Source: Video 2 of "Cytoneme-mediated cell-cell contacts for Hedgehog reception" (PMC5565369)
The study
The authors examine actin-based signalling filopodia (cytonemes) of Hh-producing cells (posterior, P, compartment) and Hh-receiving cells (anterior, A, compartment) in Drosophila wing discs and abdominal histoblasts, and study their role in Hh signalling.

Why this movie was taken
It films filopodia of P compartment abdominal histoblasts in living pupae about 30 h after puparium formation. hh.Gal4 with tub.Gal80ts drives expression in Hh-producing cells for 24 h. Panel A, control: GMA-GFP alone (actin-binding domain of moesin fused to GFP, reports actin). Panels B, B' and B'': another pupa co-expressing GMA-GFP and Ihog-RFP (Ihog is an Hh co-receptor and adhesion molecule). B shows GMA, B' Ihog, B'' the merge (GMA green, Ihog magenta). A, B and B' use inverted grey scale, so signal is dark. Anterior is left; the dorsal midline is out of view, towards the top in A and the bottom in B. Confocal imaging, one frame every 2 min for 30 min; clock printed. Scale bars 10 µm.

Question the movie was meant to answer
How do filopodia of Hh-producing cells behave over time, and does their behaviour differ with Ihog co-expression or Ihog level?

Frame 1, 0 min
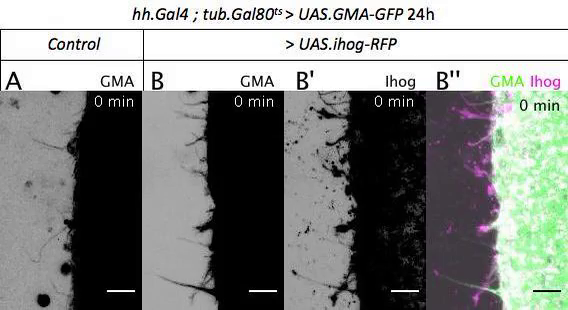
Histoblasts are the pupal epithelial cells that build the adult abdominal epidermis. Their P cells make Hh and their neighbouring A cells receive it. Hh is lipid-modified and spreads poorly by free diffusion, so earlier work proposes that P cells present it along cytonemes, actin-based filopodia that reach across the A cells. Only P cells carry the reporters here, so the A territory looks empty except for what P cells send into it. The experiment asks whether extra Ihog, which binds Hh and mediates adhesion, changes how these filopodia grow, retract or persist.

At time zero, P cells in both pupae already have filopodia pointing anteriorly from the compartment border. Control cells extend a few slender ones, two of them more than 10 µm long. Ihog-expressing cells show more protrusions, some thick or branched, and one reaches about 20 µm. Ihog is unevenly shared among them: it is heavy in stubby border protrusions and along several filopodia, but weak in a thin GMA-positive one near the long process. Ihog puncta also lie out among the A cells, perhaps on filopodia with too little GMA to see or on released membrane. The round bodies in the control are probably cell fragments or blood cells. One frame cannot show stability, so each filopodium must now be followed.

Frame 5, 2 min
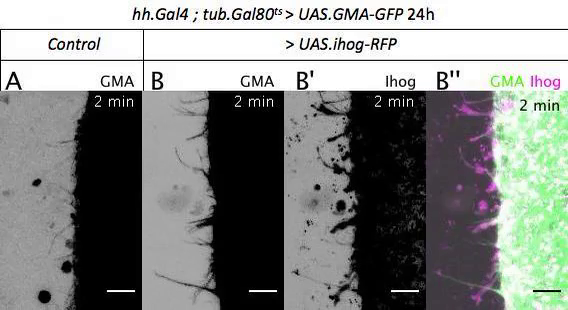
P cells remodel their filopodia within two minutes, and those carrying abundant Ihog look the more persistent. In the control, the long lower filopodium is no longer seen at its former length, the upper one has shortened to under 10 µm, and a faint new one has appeared between them. Control filopodia probably turn over by fast actin assembly and disassembly, though a thin one could also leave the focal plane.

In the Ihog-expressing pupa, the thick Ihog-rich protrusions keep their places, and the roughly 20 µm process keeps its length. Persistence does not mean complete rigidity: the stubby mid-border protrusion now splays into several GMA-positive strands, and an Ihog-positive filopodium above it forms a clear arc. The thin, Ihog-poor filopodium just below has shortened. Ihog may slow retraction by adhesion, but one interval cannot prove it.

Round bodies, some Ihog-positive, have appeared beside the border, probably wandering blood cells holding engulfed P-cell material.

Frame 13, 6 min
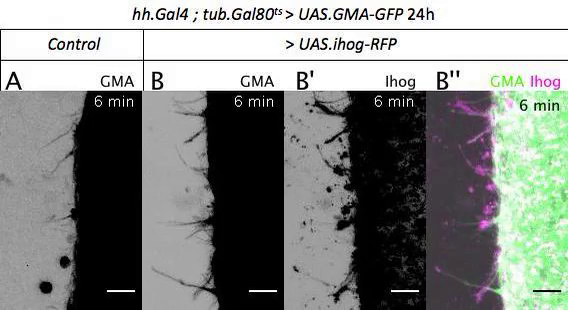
P cells without extra Ihog rebuild their filopodia within minutes. In the control, only faint remnants of about 5-7 µm are left by 4 min, then two slender filopodia stand about 13 and 15 µm long at the upper border by 6 min, and another of about 11 µm projects lower down. That means extension of roughly 3-5 µm per minute, consistent with rapid actin polymerisation at the tips, unless some swung into focus.

In the Ihog-expressing pupa, the upper thick protrusion, the oblique one below it, the arc and the 20 µm process all persist, the last still with an Ihog punctum at its tip. The mid-border protrusion qualifies my earlier view that the thick Ihog-rich ones hold their places: its Ihog compacts into a clump near the border, while thin GMA-positive strands with little Ihog spread from there, one reaching nearly 20 µm. Actin there can probably still extend quickly where Ihog is scarce, which suggests a local effect of Ihog level, though this is only one site.

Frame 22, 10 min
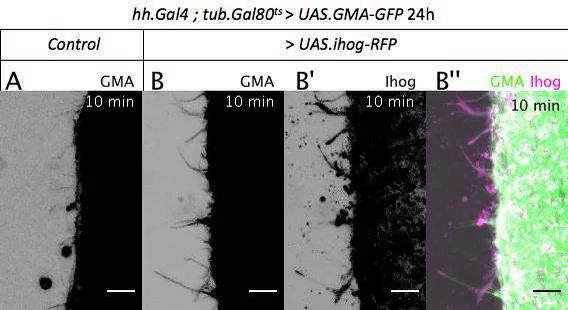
P cells without extra Ihog withdraw the filopodia they had just built, but not all at once. In the control, the uppermost long one is down to about 5 µm by 8 min, while its neighbour still spans about 11 µm and fades to a shorter remnant only by 10 min. The lower one spans about 8 µm at 8 min, but by 10 min only a blunt knob remains at its base, while faint new filopodia of 5-8 µm appear just above it. Individual filopodia therefore last from a few to several minutes, probably because tip assembly gives way to actin disassembly, although some may leave the focal plane.

With Ihog, the upper thick protrusions, the oblique one and the arc bend slightly but persist. The mid-border, Ihog-poor strands shorten from nearly 20 to about 14 µm and draw into a narrower bundle, and a thin GMA-positive filopodium with little Ihog emerges above the 20 µm process. This again associates remodelling with low Ihog in the same tissue. The long process refines that link: its shaft carries little Ihog but its tip keeps a strong signal, so local tip adhesion might be enough to hold it.

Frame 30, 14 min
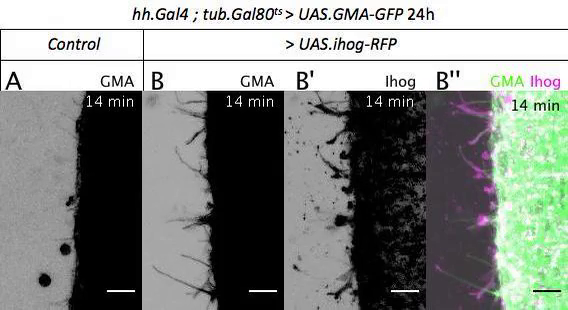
P cells in the control have withdrawn nearly all their long filopodia. The faint mid-border ones are hard to detect by 12 min, and at 14 min only weak projections of about 5-6 µm remain, including one low on the border that has stood since 10 min. This lull could mean that filopodia are built in bouts, but so few are in view that chance or defocus could also explain it.

With Ihog, the upper Ihog-rich protrusions and the arc persist through the same interval. The oblique one keeps its length of 8-9 µm but thickens, and its GMA signal roughly triples, so an Ihog-rich filopodium can probably load actin without changing its reach. At the mid-border, Ihog gathers into a tighter clump while the GMA strands separate again. The longer, faint strand carries little Ihog and reaches about 18 µm at 12 min, then about 15 µm, whereas the shorter, thicker strand carries visible Ihog. The Ihog-poor filopodium above the 20 µm process holds at 10-11 µm. Continued remodelling of the Ihog-poor strand supports a local effect.

The long process stays extended with Ihog still at its tip, compatible with tip anchoring, although no frame shows what it touches.

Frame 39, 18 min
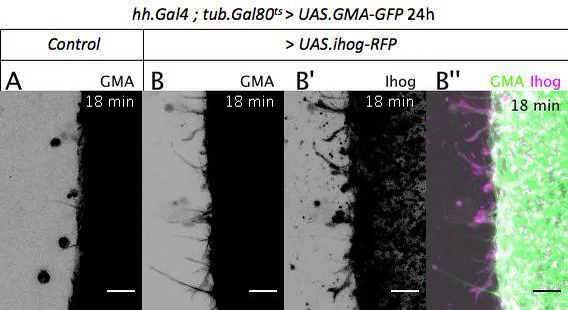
P cells in the control resume building filopodia after the lull. By 18 min a slender one spans about 12 µm from the mid-border, where only a faint projection of about 6 µm was present 2 min earlier. This fits rapid actin assembly, though movement into focus could contribute. A round GMA-positive body also appears at the border by 16 min and moves about 6 µm anteriorly by 18 min, probably a wandering blood cell carrying P-cell material.

With Ihog, the upper protrusions and the arc persist. The oblique Ihog-rich one bends into an S without withdrawing, so persistence still allows flexing. The mid-border Ihog clump breaks into lobes as its GMA strands thin and rearrange, and an Ihog-poor filopodium emerges just below, about 9 µm long at 16 min and 12 µm at 18 min. The Ihog-poor one above the 20 µm process shortens only slightly, to about 9 µm. It has now stood for 8 min, so little Ihog does not always mean rapid withdrawal.

The long process straightens while its tip Ihog shifts only about 1 µm, compatible with a shaft under tension and a tip that holds, although no contact is visible.

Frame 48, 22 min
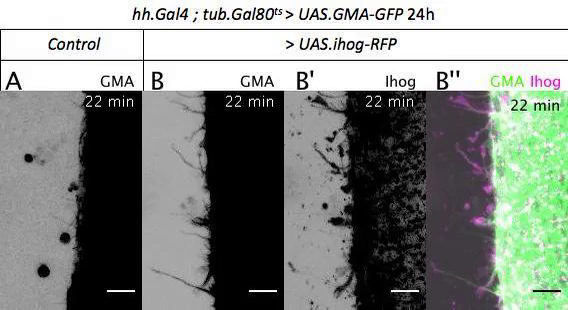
P cells without extra Ihog again take down a filopodium within minutes and build another. In the control, the slender mid-border one shortens from about 12 to 8 µm by 20 min and is a stub by 22 min, when a faint new one of about 9 µm has appeared farther along the border. These brief cycles probably reflect actin assembly followed by disassembly, although defocus could exaggerate the changes. The presumed blood cell moves about another 10 µm anteriorly, a path independent of any filopodium.

With Ihog, the upper protrusions and the arc persist, but the oblique S-shaped one loses about 2 µm and thins, its Ihog broken into separate patches. Abundant Ihog therefore does not prevent all remodelling. At the mid-border, the spread GMA strands mostly collapse into a compact tuft around the Ihog clump, and the Ihog-poor filopodium above the long process largely withdraws after about 10 min. The Ihog-poor one just below the tuft instead keeps a reach of 10-12 µm, so it has stood for at least 6 min.

The long process keeps its length while its tip Ihog elongates into a fainter streak. Much of the Ihog elsewhere dims too, so this could be bleaching or focus rather than loss from the tip, and tip anchoring stays possible.

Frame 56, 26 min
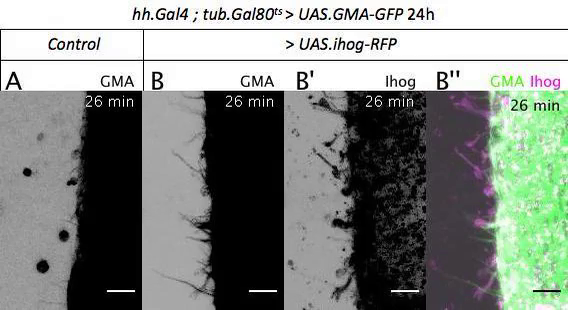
P cells rearrange their actin where Ihog is scarce, while Ihog-rich protrusions hold or regain their extent. The tuft spreads again at the mid-border into strands, the longest about 11 µm by 26 min, while its Ihog stays in a rounded clump near the border. New actin thus seems to extend without carrying much Ihog along. The Ihog-poor filopodium just below the tuft does not fit simple rapid turnover: it thickens at 24 min and still spans about 8 µm at 26 min, 10 min after it was first seen. In the control, the filopodium that appeared at 22 min shortens from about 9 to 6 µm, while a faint one low on the border reaches about 9 µm.

The arc straightens and its Ihog gathers into a bulb near the base. The oblique one regains about 8 µm, so its earlier shortening was transient. It and the upper protrusions stay Ihog-positive although their GMA fades. Ihog-bearing membrane may therefore outlast much of the actin, perhaps held by adhesion, though a focal shift could also dim GMA. The long process keeps its reach with a fainter outer shaft, and a distinct Ihog punctum remains at its tip, still compatible with tip anchoring.

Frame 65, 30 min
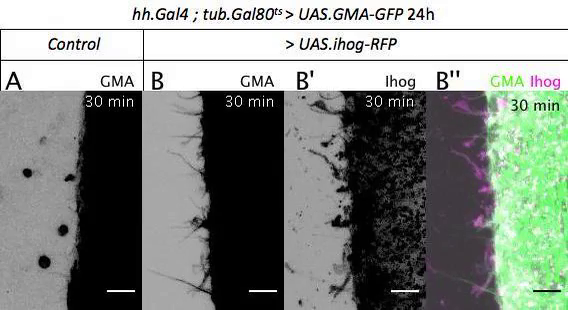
P cells finish much as they began: control filopodia come and go within minutes, while several Ihog-bearing protrusions outlast the 30 min. In the control, the low-border filopodium still spans about 8 µm at 28 min but is gone by 30 min, when another of about 7 µm stands nearby. With Ihog, the mid-border GMA strands lengthen to about 15 µm by 28 min, then become thinner and fainter but still reach about 13 µm, while their Ihog clump stays near the border and becomes lobed. This again looks like actin remodelling around an Ihog-rich base.

The arc bends again without losing reach, and an Ihog-poor filopodium of about 11 µm appears above it by 28 min. GMA strengthens again in the upper protrusions, so their dimming at 26 min was reversible, or a focal shift, and does not show that Ihog-bearing membrane outlasts actin.

The long process keeps its reach with little Ihog along its shaft but a punctum still at its tip, so tip anchoring remains possible though no contact is seen. Ihog probably favours persistence: in other work on Drosophila cytonemes, Ihog-Ihog binding between cells stabilises them (PMC8131103). One pupa per condition leaves the mechanism untested here.

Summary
P histoblasts make Hh and send actin-based filopodia anteriorly over the A cells, where earlier work proposes they present this poorly diffusing ligand. In the control, these filopodia cycled within minutes. Two were about 12 and 18 µm at 0 min, only 5-7 µm remnants were left by 4 min, and new ones of about 13 and 15 µm stood by 6 min, the last fading by 10 min. Few remained by 14 min, one of about 12 µm stood by 18 min and was a stub by 22 min, and others of 7-9 µm followed up to 30 min. Rapid actin assembly and disassembly probably drives this, although thin filopodia may also leave focus.

With extra Ihog, several protrusions outlasted the 30 min. The upper Ihog-rich ones, the oblique one and the arc bent but kept or regained their reach, and so did the 20 µm process. At the mid-border, strands with little Ihog spread (6 and 12-14 min), mostly collapsed (22 min) and regrew (26-28 min), while most Ihog stayed clumped at their base. Ihog probably favours persistence, perhaps through adhesion, as binding of Ihog between cells stabilises cytonemes in other work (PMC8131103). No contact or Hh transfer was visible here.

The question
The movie answers partly. Control filopodia extend and retract within minutes (4, 6, 10, 18 and 22 min). With Ihog co-expression, many persist from 0 to 30 min, so the difference between these two pupae is clear.

The link to Ihog level within the same tissue is weaker. The Ihog-rich upper protrusions and arc are stable, the oblique one loses about 2 µm by 22 min but recovers, and Ihog-poor mid-border strands remodel repeatedly. Yet two other Ihog-poor filopodia last about 10 min (above the long process, 10-20 min) and at least 12 min (below the tuft, 16-28 min). The long process persists with little shaft Ihog but an Ihog punctum at its tip throughout. Low Ihog below detection may matter. One pupa per condition and no Ihog dose series leave cause and mechanism open.

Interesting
1. The control tissue probably moves dorsally. Two round bodies and a GMA-positive knob at the border shift together about 14 µm toward the dorsal midline in 30 min, while another body moves differently. The first two may therefore be attached to the epithelium rather than wandering blood cells. Histoblast spreading or whole-pupa drift could explain this; confidence is moderate. Track A-cell membranes against fixed landmarks and label hemocytes.

2. Actin strands repeatedly spread from an Ihog clump that stays at their base. The clump may be an adhesive platform, or Ihog may simply enter new filopodia slowly. The pattern is clear, but at one site. Photobleach Ihog in the clump and test adhesion-defective Ihog.

3. The long process keeps an Ihog punctum at its tip for 30 min, although its shaft carries little. The punctum dims after 18 min, but Ihog elsewhere dims as well, so bleaching or focus may explain it. Adhesion at the tip may hold the process, or a stable cytoskeletal core may; confidence is low. Label A-cell membranes and microtubules, then sever the tip by laser and measure recoil.

